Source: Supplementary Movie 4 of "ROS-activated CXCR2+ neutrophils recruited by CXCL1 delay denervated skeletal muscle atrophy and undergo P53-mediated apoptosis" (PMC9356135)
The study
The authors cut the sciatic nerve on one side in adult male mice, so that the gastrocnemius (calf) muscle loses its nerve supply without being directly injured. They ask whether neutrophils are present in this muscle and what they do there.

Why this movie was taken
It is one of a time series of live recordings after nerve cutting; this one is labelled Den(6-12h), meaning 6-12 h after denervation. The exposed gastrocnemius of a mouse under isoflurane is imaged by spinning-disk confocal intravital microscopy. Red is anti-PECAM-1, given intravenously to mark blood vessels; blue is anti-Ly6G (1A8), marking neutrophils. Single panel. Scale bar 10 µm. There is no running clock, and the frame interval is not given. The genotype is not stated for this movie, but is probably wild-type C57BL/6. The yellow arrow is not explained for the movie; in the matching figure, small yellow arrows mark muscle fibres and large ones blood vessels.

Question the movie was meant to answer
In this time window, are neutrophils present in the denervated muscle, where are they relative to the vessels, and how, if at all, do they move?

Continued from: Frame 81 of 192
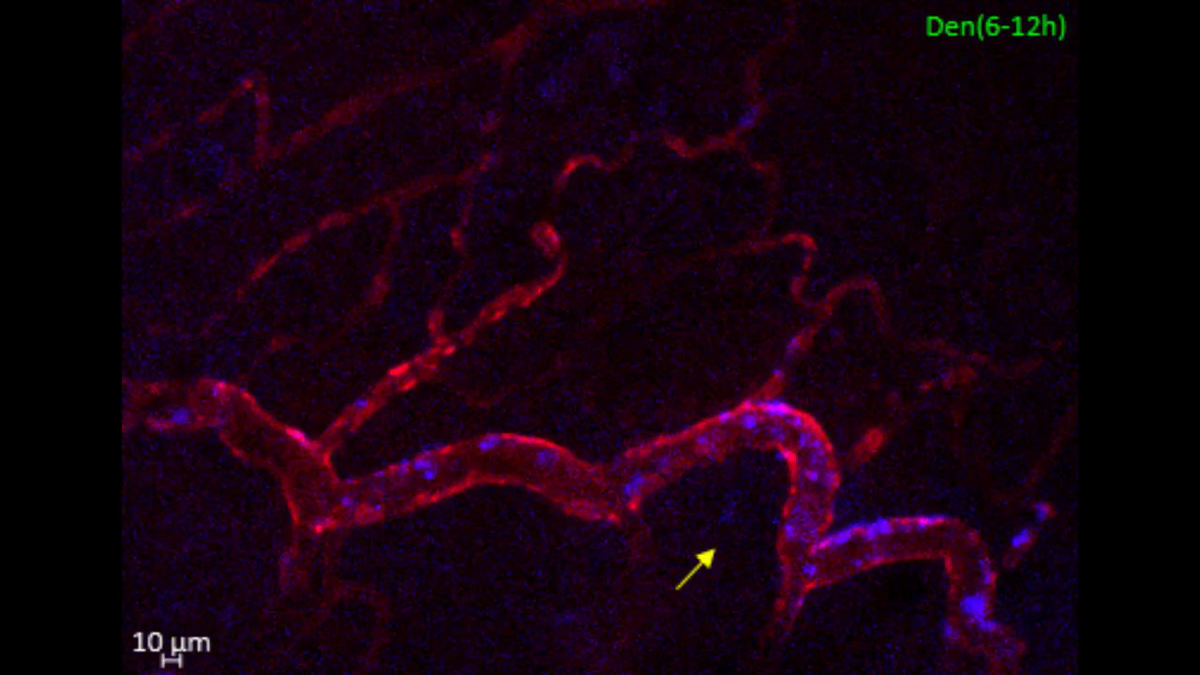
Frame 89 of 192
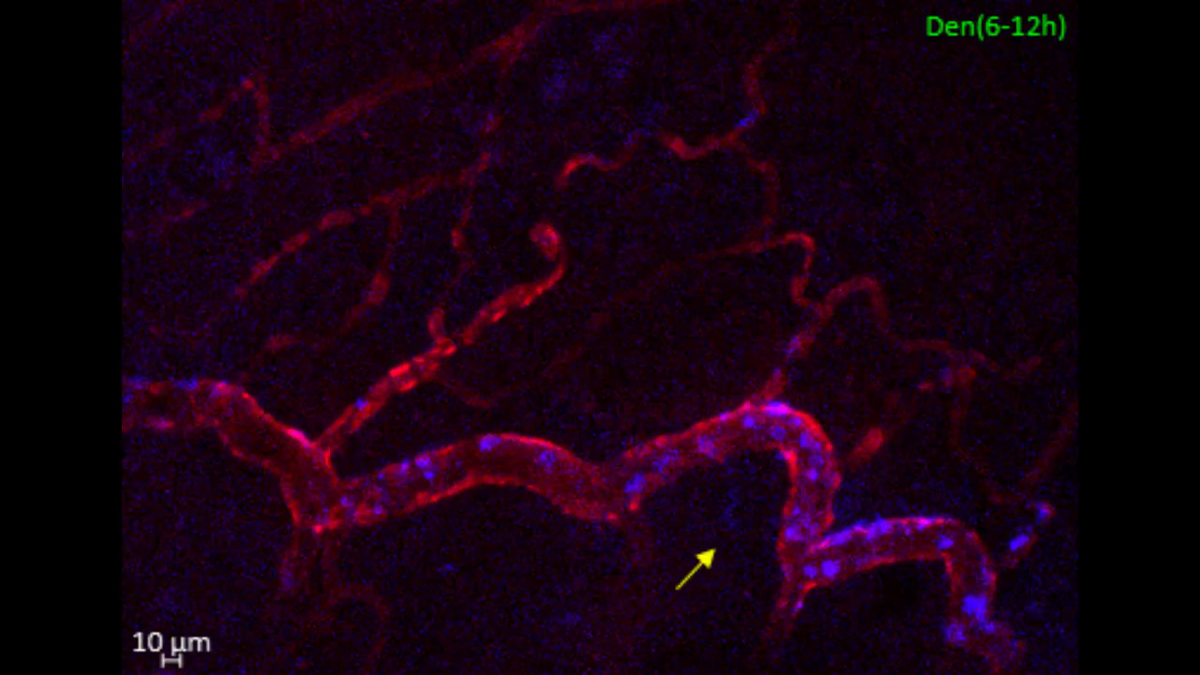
A neutrophil rolls the length of the venule's lower limb past cells that stay attached, which extends the drainage reading upstream. A bright Ly6G-positive cell enters at the low end, passes beside the resident cluster, rounds the corner and continues toward the bend. Its steps are roughly 25-45 µm per frame, shortening to about 12 µm as it comes alongside an adherent cell that has not moved. The cluster's brief stretching is this cell passing, not cells pulling free of it. The final shortening fits a roller slowing on the wall, although only persistence would reveal arrest. Another cell now shows at the corner behind it.

In the small side vessel beside the lower limb, one neutrophil holds while the other stretches along the lumen and its front creeps toward the venule. It moves only a fraction of a micrometre per frame, so this is probably crawling, a much slower process than the rolling nearby.

The cells noted beyond the oblique branch junction were only passing. The paired arrests and the bend cells hold, and none visibly crosses the PECAM-1-lined wall.

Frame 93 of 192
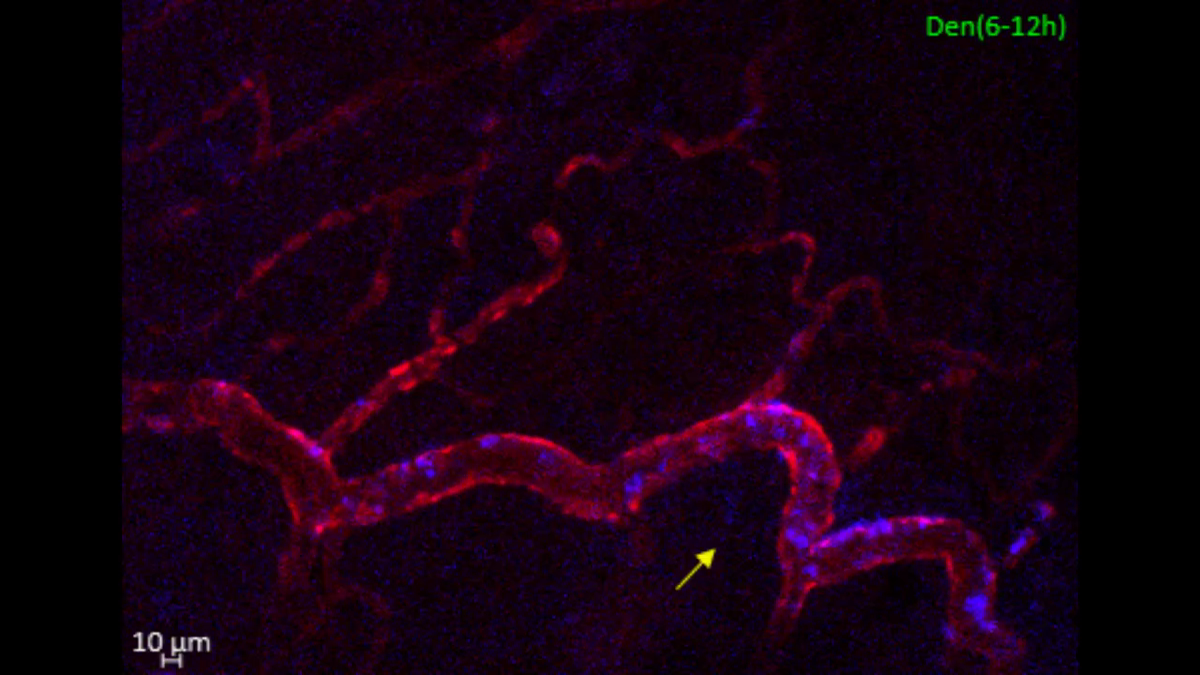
The neutrophil that rolled up the lower limb probably stops where the limb meets the bend segment. The bright Ly6G-positive cell leaves the side of its adherent neighbour, shows again against that neighbour so that the pair briefly looks elongated, and then the neighbour is compact again while the signal just inside the segment rising to the bend becomes larger and brighter. Steps of about 10 µm, after much longer ones lower in the limb, fit rolling that slows toward arrest, although a shape change in the adherent cells could look similar and the new signal has been in place for only the last frame. The cell at the far corner fades over the first frames, so it did not arrest.

A neutrophil also shows at the oblique branch junction in the last frame only, so its arrest is untested. The paired arrests and bend cells hold. In the small side vessel, the elongated neutrophil goes on edging toward the venule while its neighbour stays, as slow crawling would produce. None visibly enters the fibre territory.

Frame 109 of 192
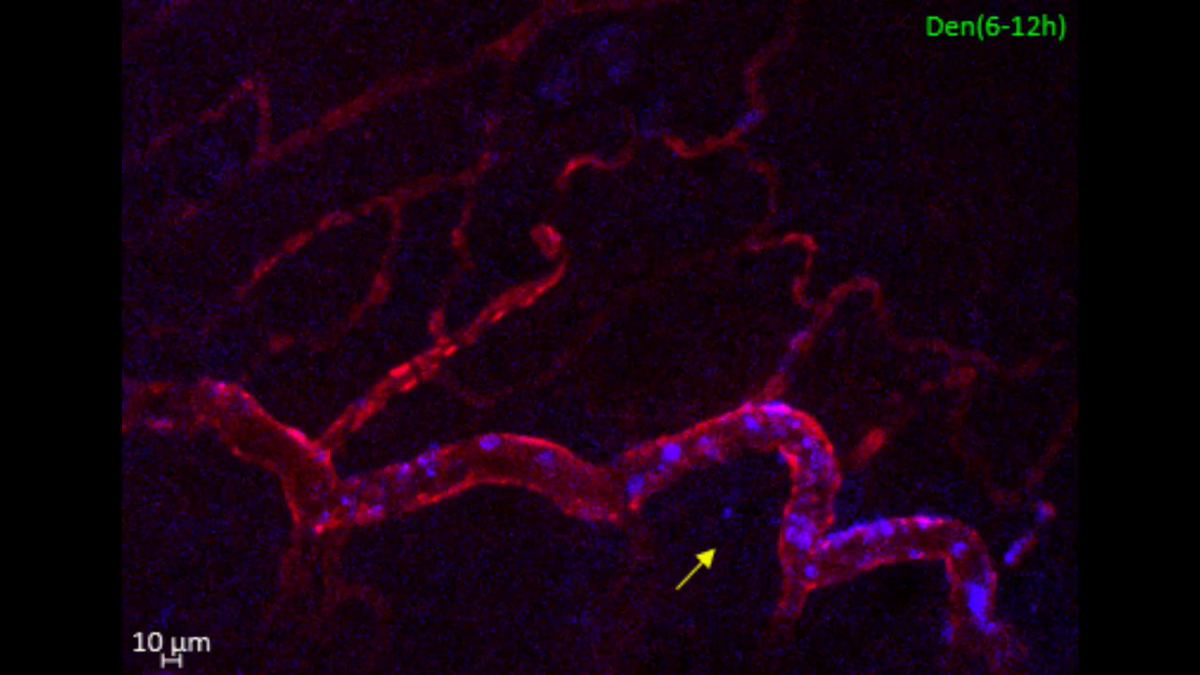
Another neutrophil has rolled through the bend and is probably now stopping. By about two-thirds of the way through the interval, a bright Ly6G-positive cell appears just past the resident bend cells. It next lies about 20 µm farther toward the dip, then about 10 µm farther again, and after that shifts only a few micrometres. This slowing fits rolling giving way to firm adhesion, and the direction again supports drainage away from the bend, though persistence must confirm arrest.

The cluster low in the lower limb enlarges and stretches, probably as an incoming cell stops beside attached neighbours or as they change shape. A cell settles at the far corner at the very end.

Two neutrophils crawl slowly in narrow vessels. In the small vessel beside the lower limb, the elongated cell's front has continued toward the venule. In the thin branch joining the bend, the elongated cell's leading edge moves away from the venule, so crawling here is not simply following drainage.

In the fibre territory near the arrow, a faint streak that was already present brightens into a compact spot in the same place over the last few frames. It could be part of an extravascular neutrophil, a cell in an out-of-focus capillary, tissue background or debris, and no crossing of the PECAM-1-lined wall is seen.

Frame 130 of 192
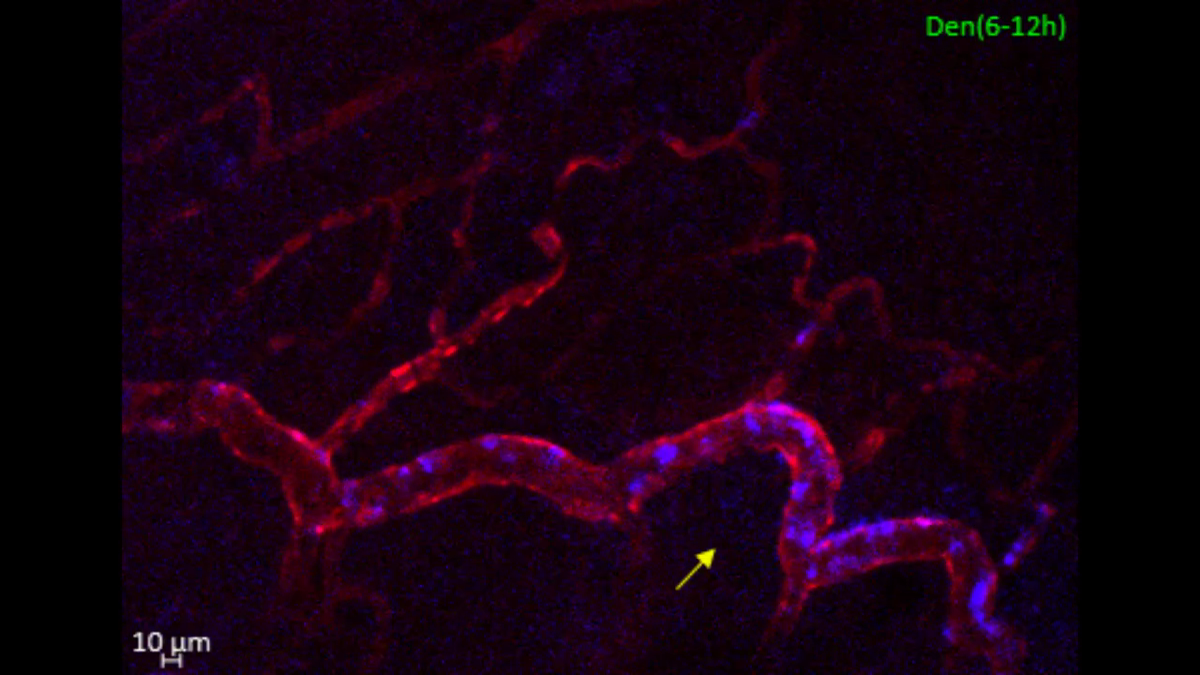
The neutrophil that had slowed past the bend has now arrested. It stays on the venule wall throughout, creeping only about 4 µm downstream, which confirms the shift from rolling to firm adhesion. A second arrest follows in the segment rising to the bend and can be traced almost frame by frame: a Ly6G-positive cell comes off the lower limb, passes the junction in steps that shorten from about 25 µm to 5 µm, and then holds for the rest of the interval. Another cell slides around the outer wall of the bend at only about 5 µm per frame, over roughly nine frames, which fits slow rolling. Faster ones pass near the dip.

In the small vessel beside the lower limb, the elongated neutrophil separates into two compact bodies, so it was probably two cells in file, although one cell with a narrow waist is possible. In the thin branch joining the bend, the neutrophil contracts into a bright body and keeps crawling away from the venule.

The cluster low in the lower limb lengthens without leaving. The compact spot near the arrow fades back to the faint streak it arose from. A cell moving off or a focus change would look alike, so it does not show a neutrophil in the tissue. None visibly crosses the PECAM-1-lined wall.

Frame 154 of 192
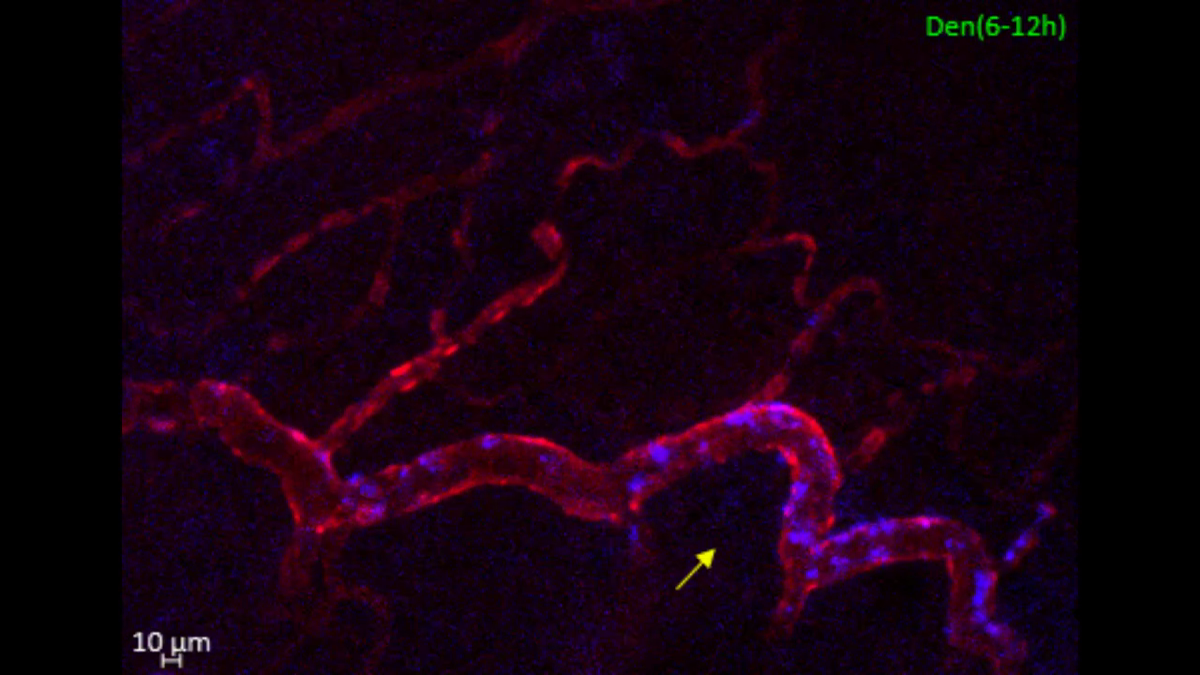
Recruitment goes on beside a consolidating attached population. The cells arrested in the segment rising to the bend and just past the bend hold throughout. Early on, one neutrophil rolls up the outer wall of the bend in steps of about 10-25 µm and stops against the downstream edge of the bend cluster, extending it.

Near the oblique branch junction, a Ly6G-positive cell creeps about 10 µm downstream over a dozen frames, which fits crawling, and then lets go. At about the same time another cell rolls in along the straight stretch and arrests just short of the spot it left, so one neutrophil is lost as another is gained.

The neutrophil in the thin branch joining the bend has not been washed out. It crawls roughly another 10 µm away from the venule and reaches the branch's kink, dimmer than before. This opposes the drainage direction if the branch feeds the venule.

The lower-limb cluster enlarges, then separates into a compact body and smaller neighbours, still attached. A small Ly6G spot sits at the bend's inner wall, partly beyond the PECAM-1 line, throughout. It might be an early crossing or a cell overlying the wall, and it does not advance into the muscle. A signal below the dip is too recent to judge.

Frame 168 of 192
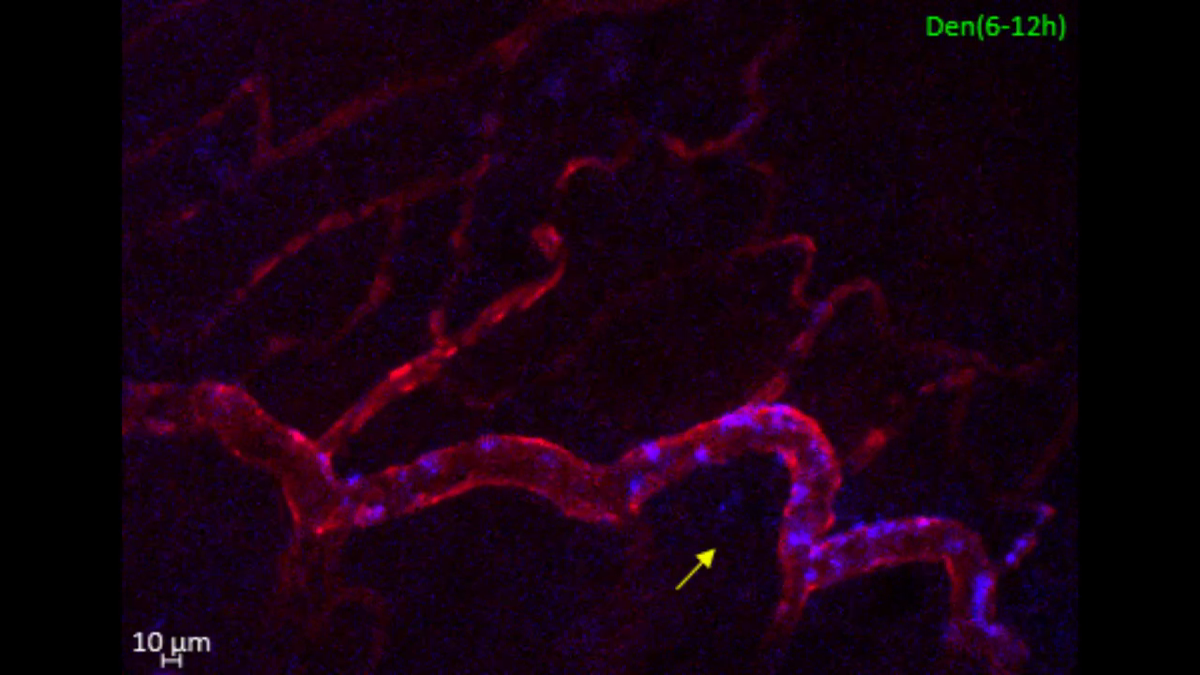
The venule gains another firmly attached neutrophil just downstream of the bend. A Ly6G-positive cell brightens at the bend's inner wall, lies about 45 µm downstream in the next frame and about 10 µm farther in the one after, and then holds beside its arrested neighbour. One roller that slowed and stopped accounts for all three positions, though the long first step leaves some doubt.

The signal below the dip vanishes at once. The extra signal at the group near the oblique junction goes too, so it was only passing, while the other cells of that group stay. The cluster low in the lower limb elongates again without leaving, and the neutrophil at the kink of the thin branch shows renewed lengthening, as a crawling cell would.

Along the lower limb's wall facing the bend, small Ly6G bumps project slightly past the PECAM-1 line. They were there well before this interval, and the amount of signal beyond the wall is not growing. They could be stalled protrusions, cells lying within or over the wall, or projection blur; none detaches outward. The spot at the bend's inner wall also gets no farther, and the faint signal near the arrow is too weak to call an extravascular neutrophil.

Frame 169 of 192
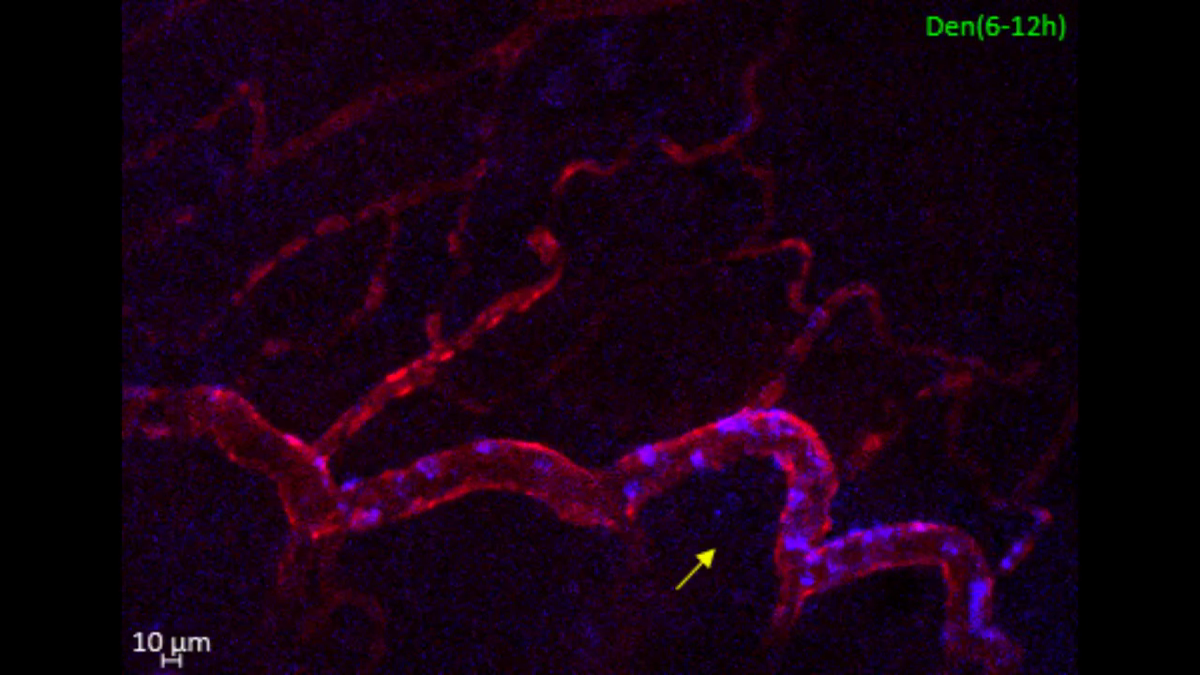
The attached neutrophils hold through this single step. The whole tissue shifts by only a few micrometres, and Ly6G-positive cells move with the PECAM-1-lined wall rather than along it. The newest arrest, between bend and dip, keeps its spacing from its neighbour, as do the cells in the bend, the paired arrests near the oblique junction, the elongated cluster low in the lower limb and the cells lodged in the small side vessel. Moving with the wall is what integrin-type firm adhesion would produce, though the molecules are not tested here. No roller can be followed across the step.

The small Ly6G bumps on the lower limb's wall and the spot at the bend's inner wall stay where they were, neither extending nor detaching, so early crossing remains only a possibility. The faint speck near the arrow persists but is much smaller than the attached cells, too small to call a neutrophil in the muscle.

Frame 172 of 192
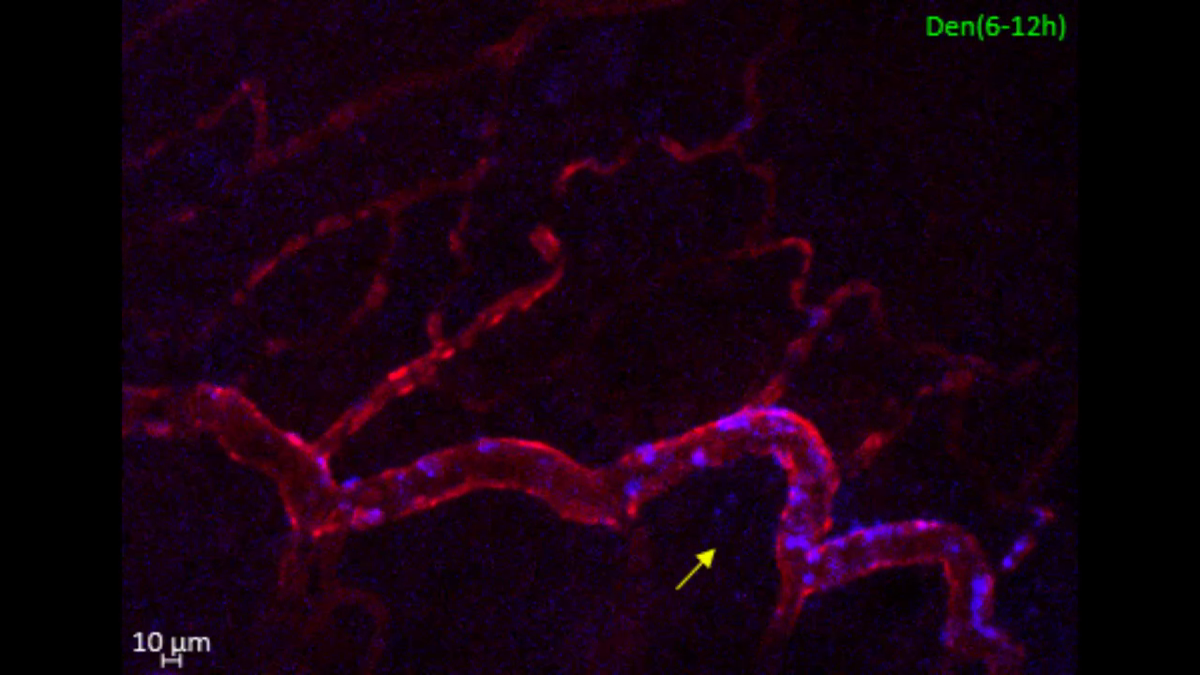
The attached neutrophils hold again, so firm adhesion remains the dominant state and no roller can be followed through these few frames. The arrested cells on either side of the bend, those short of the oblique junction and those lodged in the small side vessel keep their spacing relative to the PECAM-1-lined wall. A Ly6G-positive cell also stays at the kink of the thin branch joining the bend. It is probably the one that has been crawling outward from the venule, now paused or changing shape in the narrow lumen.

The cluster low in the lower limb draws out slightly at its lower end without leaving, consistent with attached cells changing shape or sliding against each other.

Along the lower limb's wall facing the bend, the small Ly6G bumps are still present and briefly look more pointed. They keep to about the same sites, which makes pure noise less likely, but none lengthens steadily or detaches. They could be probing protrusions, an early step in crossing, or cells overlying the wall. Near the arrow, only specks much smaller than a neutrophil appear.

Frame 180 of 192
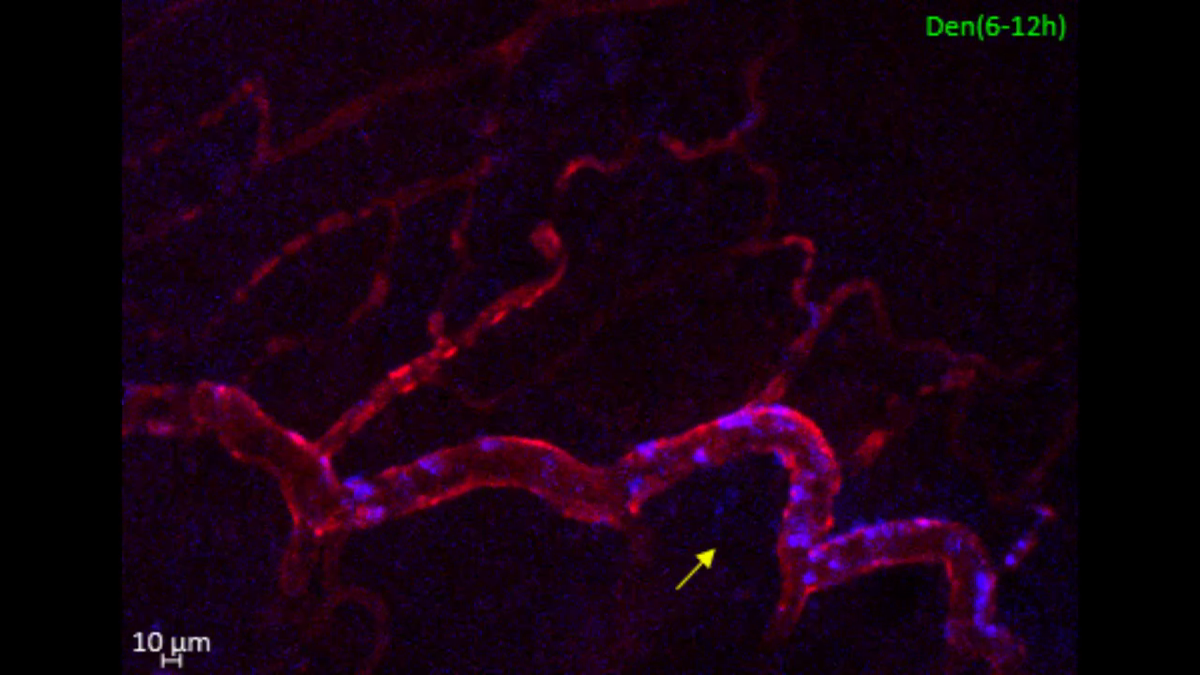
Rolling resumes past the attached neutrophils and again runs away from the bend. About midway through the interval, a bright Ly6G-positive cell appears on the venule wall opposite the oblique branch, at the mouth of another small vessel that may have delivered it. One frame later it lies about 13 µm farther along the wall into the vessel beyond the junction, and then it is gone. This short step along the PECAM-1 line fits rolling without arrest, in the expected drainage direction.

A second neutrophil probably follows. In successive frames, signals appear just past the dip, then about 15 µm on beside an attached cell in mid-stretch, then about 50 µm on, and finally another 50 µm on at the group short of the oblique junction, which suddenly enlarges. The even direction supports a single cell, but the long gaps leave doubt, and only persistence would show that it has stopped.

The longer-held cells in the bend, lower limb and small side vessel barely shift. The neutrophil at the kink of the thin branch draws out into the next capillary segment, still heading away from the venule. The bumps on the lower limb's wall do not extend, and no neutrophil visibly enters the muscle.

